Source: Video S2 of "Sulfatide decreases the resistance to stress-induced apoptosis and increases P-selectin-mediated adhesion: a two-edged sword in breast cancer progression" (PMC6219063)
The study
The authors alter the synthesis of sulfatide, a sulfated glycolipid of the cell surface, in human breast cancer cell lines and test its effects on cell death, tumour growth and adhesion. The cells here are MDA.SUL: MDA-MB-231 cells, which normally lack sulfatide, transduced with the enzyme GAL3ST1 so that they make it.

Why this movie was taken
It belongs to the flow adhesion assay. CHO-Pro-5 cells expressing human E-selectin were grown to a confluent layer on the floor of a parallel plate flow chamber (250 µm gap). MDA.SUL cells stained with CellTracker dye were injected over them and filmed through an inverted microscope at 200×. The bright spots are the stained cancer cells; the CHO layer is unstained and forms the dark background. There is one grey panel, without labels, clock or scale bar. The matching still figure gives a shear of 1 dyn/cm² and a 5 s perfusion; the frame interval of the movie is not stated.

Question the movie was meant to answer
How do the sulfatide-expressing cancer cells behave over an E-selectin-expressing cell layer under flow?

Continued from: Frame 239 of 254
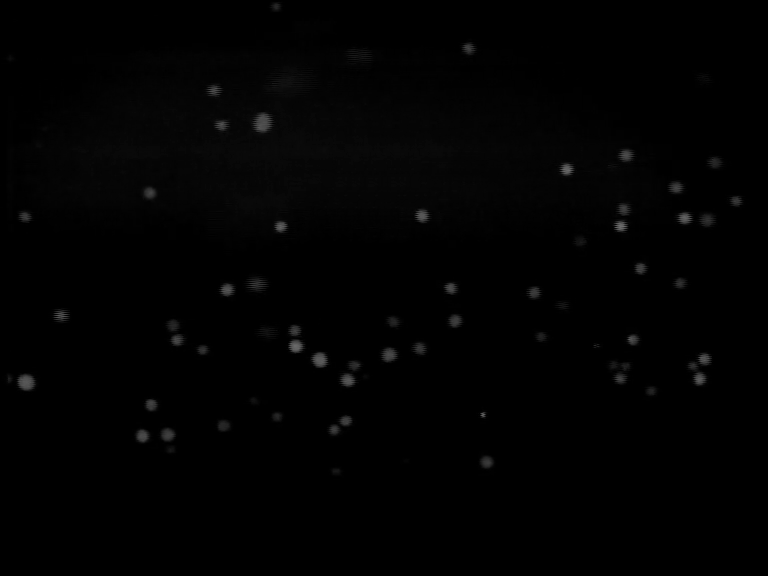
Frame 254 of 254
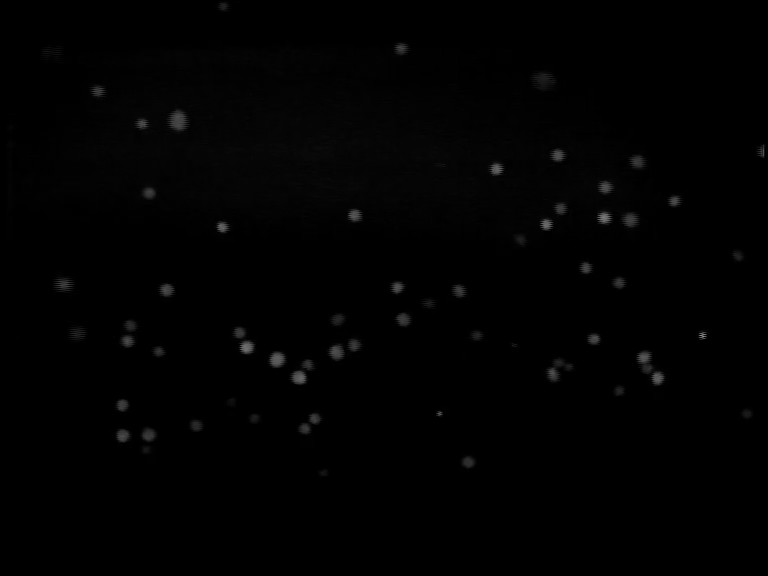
The movie ends with one cancer cell still anchored to the E-selectin layer and the rest in transit. The captured cell shows no visible shift while focused cells in other lanes advance steadily, about one and a half to five diameters. Its last foothold therefore behaves as a firm attachment, not as rolling. No other cell arrests.

A blurred cell overtakes a focused one, covering about three times its distance, and neither changes pace as they overlap, so they probably pass at different heights. On the slow side of the central row, a trailing cell closes on its neighbour without sticking. One close pair swaps leaders but its members also drift slightly apart, so it could be either a doublet or independent cells.

Small particles now outpace nearby cells, one by about twofold, so my earlier idea that fragments ride in slower fluid does not hold generally.

Sulfatide-bearing cells thus rarely arrest in this movie. Whether E-selectin holds the captured cell, or slows any near-floor cells, needs selectin-free and sulfatide-free controls.

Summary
Flow carries sulfatide-bearing breast cancer cells over CHO cells displaying E-selectin, a lectin whose rapidly exchanging bonds can tether or roll cells near a surface. Times are frame numbers because the interval is unknown.

Until frame 85 every cell I followed drifts without stopping. Fast, blurred cells, probably higher in the stream, pass slower, focused ones. Cells are slowest toward one side, and several close pairs trade leaders as tumbling doublets would. Between frames 85 and 87 one cell of such a doublet stops abruptly. Its partner swings downstream of it by 95, creeps forward by 125 and is swept away by 143, while the captured cell stays. A colliding doublet displaces it about a third of a diameter near frame 188, but it holds to frame 254.

Cells in all lanes slow together, gradually, by about 40% from the opening frames to frames 207–239, then recover slightly. Small particles slow too, so flow probably weakened, perhaps while cells settled. I saw no second lasting arrest.

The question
The movie answers the question partly. Of more than a hundred cells tracked across the middle of the field, one made a lasting attachment. Frames 1, 36 and 80 show steady transit; frames 88, 95, 143, 207 and 254 show capture, loss of the partner, survival of a collision and continued attachment. In the companion movie over P-selectin, at least three cells come to a lasting stop, some after slowing over tens of frames; no comparable slow approach preceded the stop here.

The movie does not show whether E-selectin or sulfatide supplies the one anchor. Purified sulfatide bound P- and L-selectin but not E-selectin (PMC6722823). Parental MDA-MB-231 cells are reported both to lack E-selectin interactions under flow (PMC3553003) and to bind it through CD44v4 (PMC2265551). E-selectin-free CHO cells and sulfatide-negative MDA-MB-231 cells are needed.

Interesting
First, cancer cells stick to each other more often than to the layer. One doublet swaps leaders about every 17 frames for over 100 frames. Tracked doublets advance roughly 11–17 diameters per full turn, far more than rolling without slip would give (about 3 for one cell, 6 for a pair end over end). These doublets, and probably neighbours keeping their pace, therefore drift above the floor. Sticking could reflect incomplete dissociation or adhesion affected by sulfatide; counting doublets in control and MDA.SUL suspensions would test this.

Second, the capture site is unusual. Cells in its lanes drop to about 60% of their speed one to two diameters upstream of it, starting before the capture, and passing cells bow outward around it. An unstained raised cell in the CHO layer is a likely guess, so the captured cell may have been snagged. Imaging the CHO layer would test this, and E-selectin-blocking antibody or calcium chelation would test selectin dependence.

Third, the anchor yields yet holds. Its shift under collision is clear; a membrane tether, a pivoting contact or bond turnover is a guess. Membrane dye with high-speed side-view imaging could reveal tethers. Slow rolling by the slowest single cells is unlikely but not excluded; tracer beads and selectin-free layers would settle it.

